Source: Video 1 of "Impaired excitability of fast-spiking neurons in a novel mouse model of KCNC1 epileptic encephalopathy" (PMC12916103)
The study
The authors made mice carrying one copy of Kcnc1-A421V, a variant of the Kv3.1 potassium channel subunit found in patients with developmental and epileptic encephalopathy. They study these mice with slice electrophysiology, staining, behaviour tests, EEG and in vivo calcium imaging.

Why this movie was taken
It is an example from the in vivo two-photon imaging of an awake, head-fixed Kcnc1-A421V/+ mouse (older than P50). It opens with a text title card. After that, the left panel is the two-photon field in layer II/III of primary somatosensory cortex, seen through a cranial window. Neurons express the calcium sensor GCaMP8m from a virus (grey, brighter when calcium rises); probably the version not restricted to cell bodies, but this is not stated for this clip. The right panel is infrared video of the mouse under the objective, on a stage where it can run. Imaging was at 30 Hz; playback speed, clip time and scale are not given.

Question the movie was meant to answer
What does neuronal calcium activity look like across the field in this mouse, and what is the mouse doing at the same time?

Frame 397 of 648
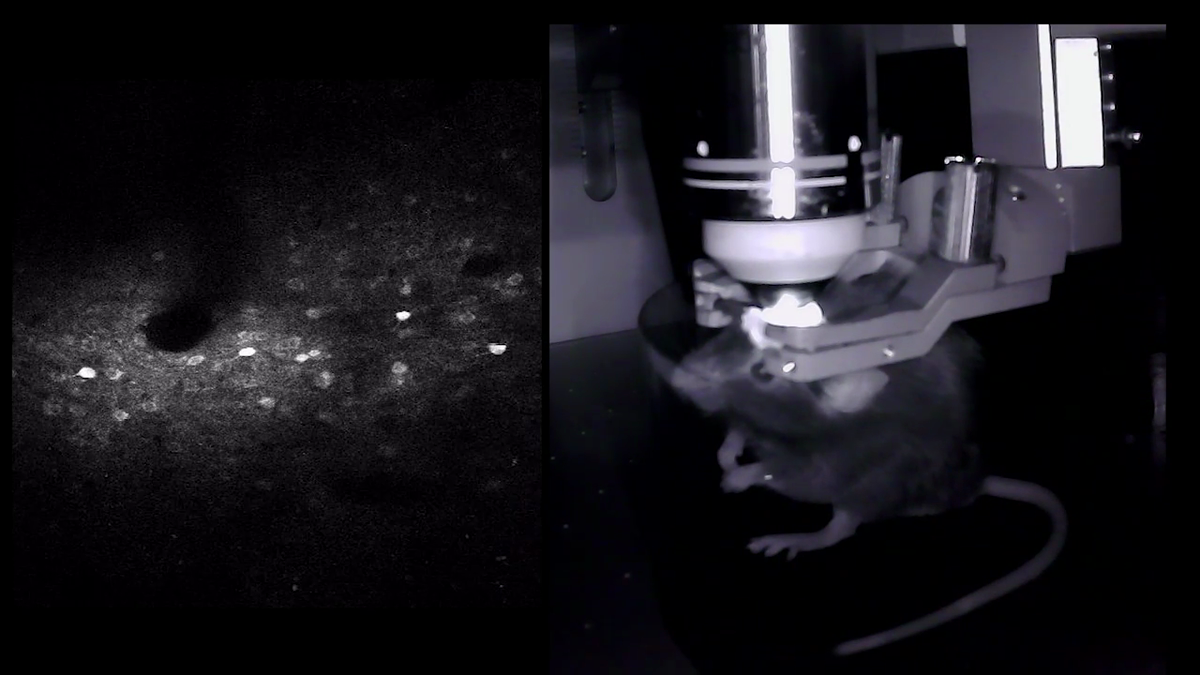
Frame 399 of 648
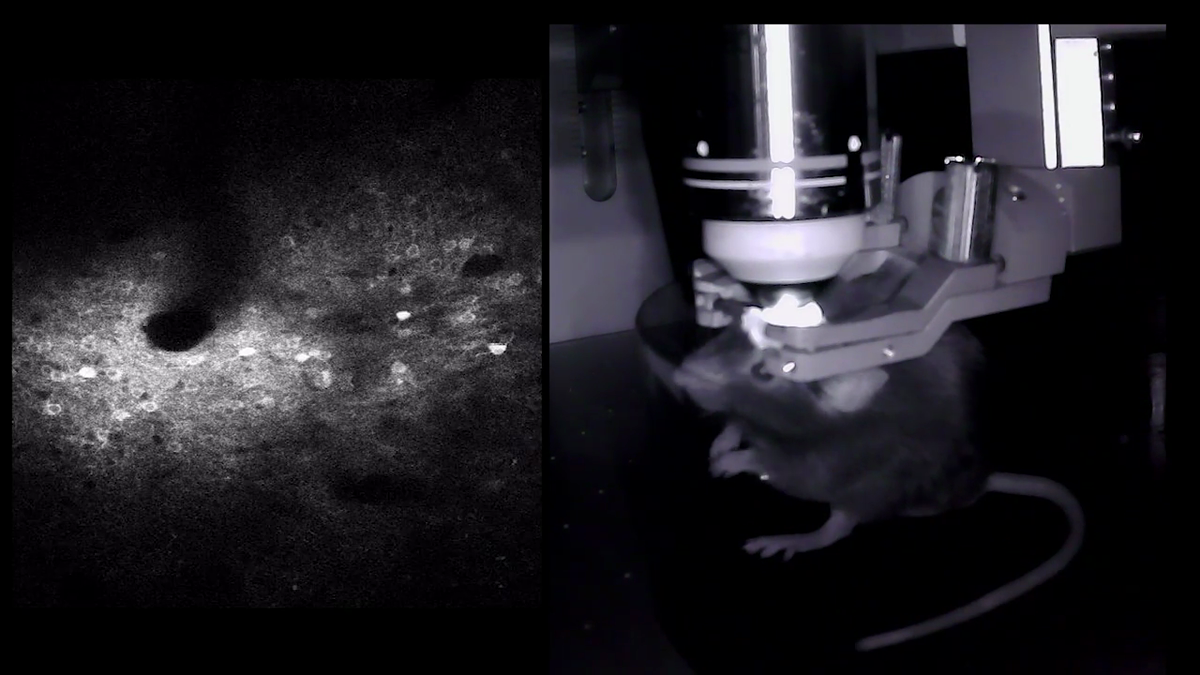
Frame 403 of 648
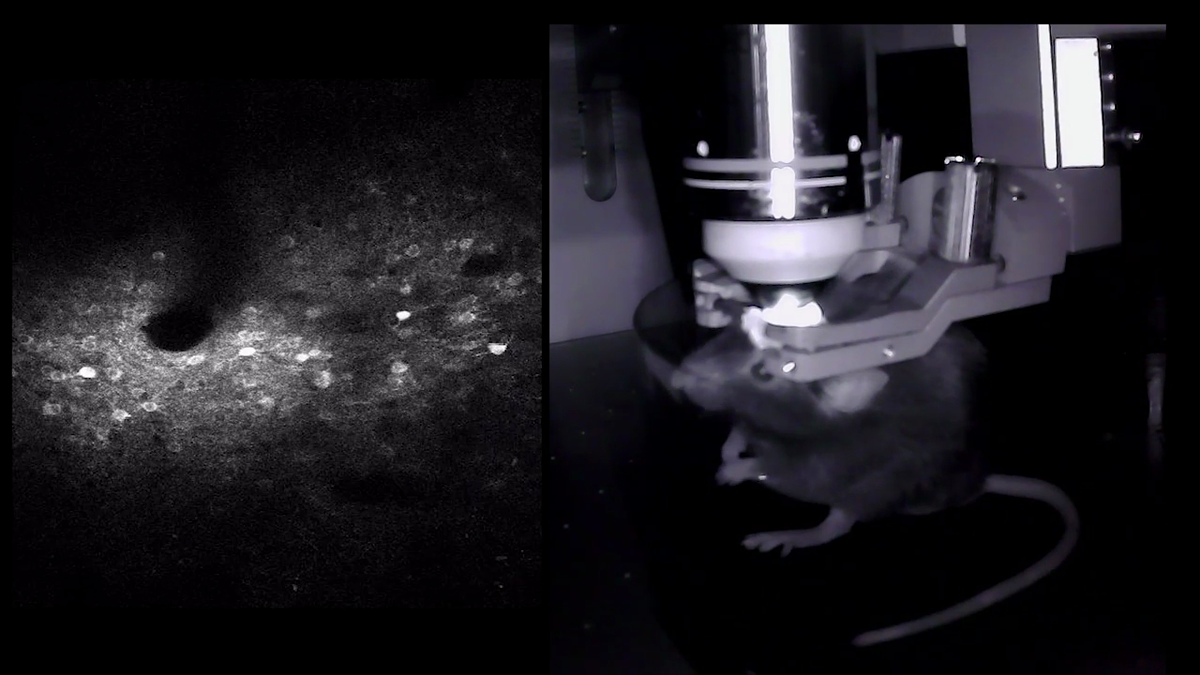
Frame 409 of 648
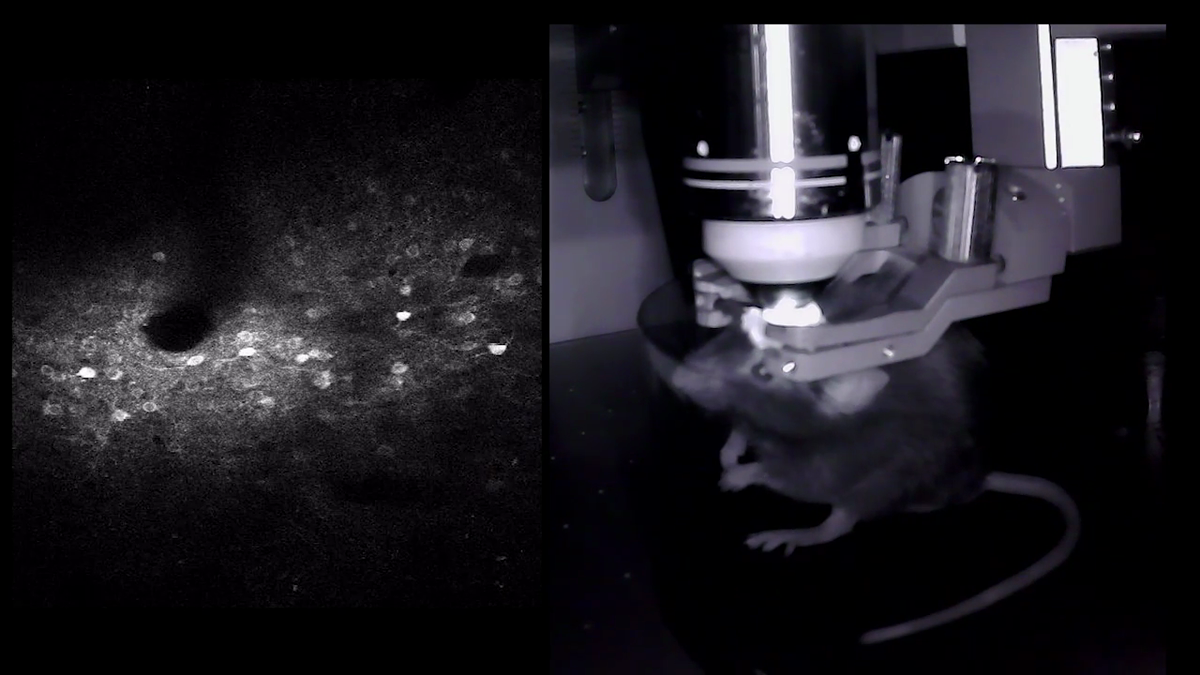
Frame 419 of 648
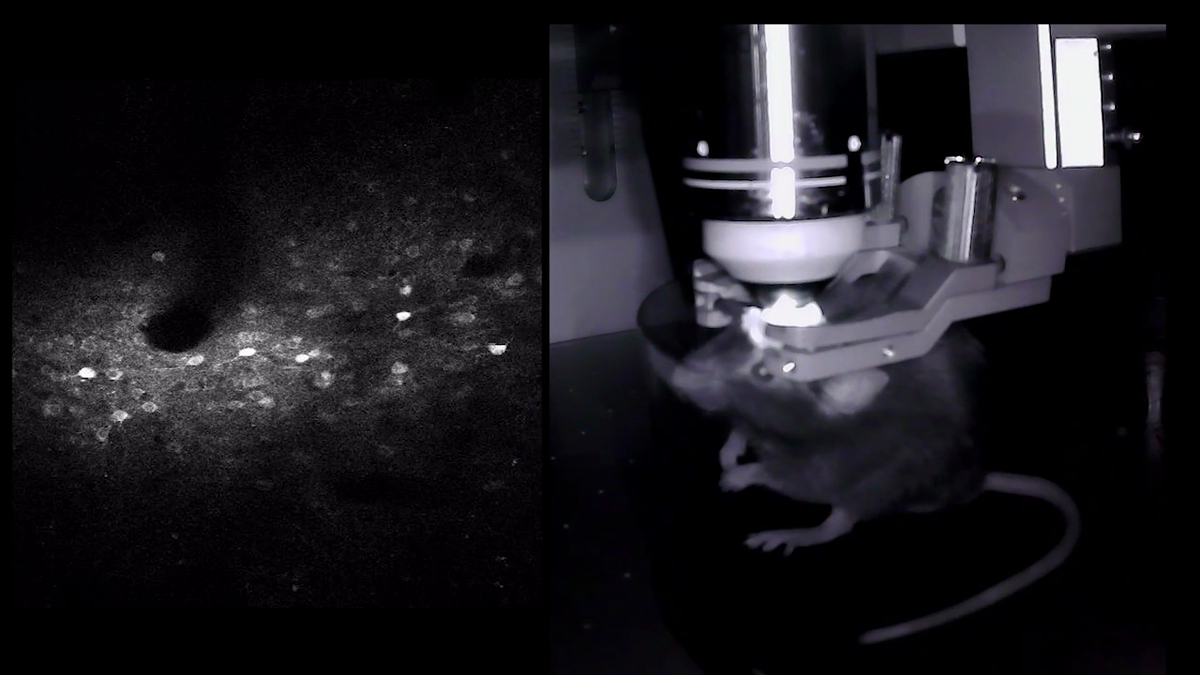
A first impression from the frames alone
One abrupt field-wide discharge coincides with a brief jerk-like movement. Seen: between consecutive calcium images, neuropil signal about doubles on both sides of the vessel and many faint somata appear as rings. The vessel lumen gains little, which argues against a light leak or a focal shift. In the same interval the forepaws flick up, the hind foot slides and the tail swings out, with no running. Established: cortical hypersynchrony can drive myoclonus, but limb movement also sends reafferent input to S1. Inference: this resembles a myoclonic-type population discharge. Weakened Kv3.1-dependent fast-spiking inhibition could permit it, but neither inhibition nor electrical activity is measured. The title card announces the discharge but says nothing about a movement.

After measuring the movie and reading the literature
Cortex-wide flash accompanies a brief twitch
In one clip of a mouse carrying an epilepsy-causing potassium channel variant, the imaged patch of cortex lights up once as the resting mouse twitches, and the source paper already reports this pairing as a probable myoclonic seizure.

Two limits come first. This is one event in one clip, and the order of brain signal and movement cannot be read, because the calcium panel is held for about five file frames.

Within those limits the observation holds. The mouse sits still with forepaws raised. In one calcium update, tissue signal jumps from 0.11 below to 0.75 above the clip median, then decays over about four updates; it never exceeds 0.18 otherwise. Of 107 updates this is the only one beyond z=5. In the same interval forepaws lift, the head moves, the hind foot slides and the tail shifts to a new resting place. Forepaw, hind foot and tail motion is about ten times the next largest value, while the fixed rig shows none.

The flash is mainly neuropil. Of 81 unsaturated soma-sized spots, 73 rise beyond z=3, but only 21 do so after subtracting their surroundings. The paper likewise warns that neuropil contaminated the somatic signal.

An artefact is unlikely but not wholly excluded. The image does not shift sideways and the border stays black. Against this, the dark vessels brighten 1.7 to 1.9-fold, so the reader's lumen argument is weak, and the fine pattern correlates less well with baseline during the event. Scattered light and newly visible rings can explain both; a small axial shift cannot be tested.

A myoclonic-type discharge is the best explanation, at 0.85. The clip alone cannot tell it from a twitch feeding back onto somatosensory cortex. Smaller movements here carry no calcium rise, but they are too small to decide. What tips the balance is the study itself: discharges in seven of seven mutants and none of five wild types, and similar jerks with large EEG spikes in separate recordings. Video 2 shows such abrupt jerks in a freely moving mouse, without calcium imaging. Whether weak fast-spiking inhibition permits the event is untested; the authors favour distal drive and saw no difference in PV cell recruitment.

The finding is not new. The text cites this movie for a 'brief diffuse twitch involving the facial musculature and bilateral limbs' in a stationary mouse. Figure 8B shows a closely similar field and 8C plots the spike over a flat speed trace. The nearest independent paper opened, PMC10809036, describes neuropil population spikes in drug-provoked seizures. All that remains is numbers for one event, plus the hind foot and tail. Onset order at full rate and size-matched wild-type twitches would be the useful next tests.

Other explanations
1) Ordinary twitch with sensory feedback or arousal. For: S1, same interval, order unknown, only one large movement in the clip. Against: wild types had no z>5 discharges (0 of 5), and their plotted field signal shows only low peaks with locomotion. In this clip the ten next-highest movement updates carry calcium changes of only -0.09 to +0.09, and calcium and movement are uncorrelated outside the event (rho 0.02, p 0.82); this is weak evidence since those movements are about tenfold smaller or mere codec noise. Sole cause about 0.09; contributor likely. 2) Focus, motion or light artefact. For: coincides with movement; dark vessels rise fractionally; pattern correlation dips. Against: no lateral shift, border black, decay over several updates after most movement, and 21 of 81 somata rise above their surroundings. About 0.04. 3) Editing or compression. Against: rig z -0.4 and 0.9 at the event; codec-like blips fall at 251 and 501. About 0.02.

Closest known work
PMC12916103 (opened, the source): same clip, discharge, twitch and myoclonic reading. Left as new: only numbers for this one event and the naming of hind foot and tail. PMC10809036 (opened in part): nearest independent paper; population pre-ictal spikes in neuropil with EEG under PTZ; drug-provoked, myoclonus not found in the passages returned. PMC5955878 (abstract only): stargazer absence seizures in V1, where about 80% of neurons reduce activity. PMC13326863 (abstract only): ordinary whole-body twitches co-occur with whisking, relevant to rival 1.

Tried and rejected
Lateral shift, repeated frames, keyframe blips and rig motion do not explain the event. No second discharge or comparable twitch found in this clip. Ordering movement and calcium failed. The reader's lumen argument is weak: small in grey levels but 1.66-fold. 'Many somata light up' is narrowed: 73 of 81 raw, 21 of 81 above surrounding neuropil.

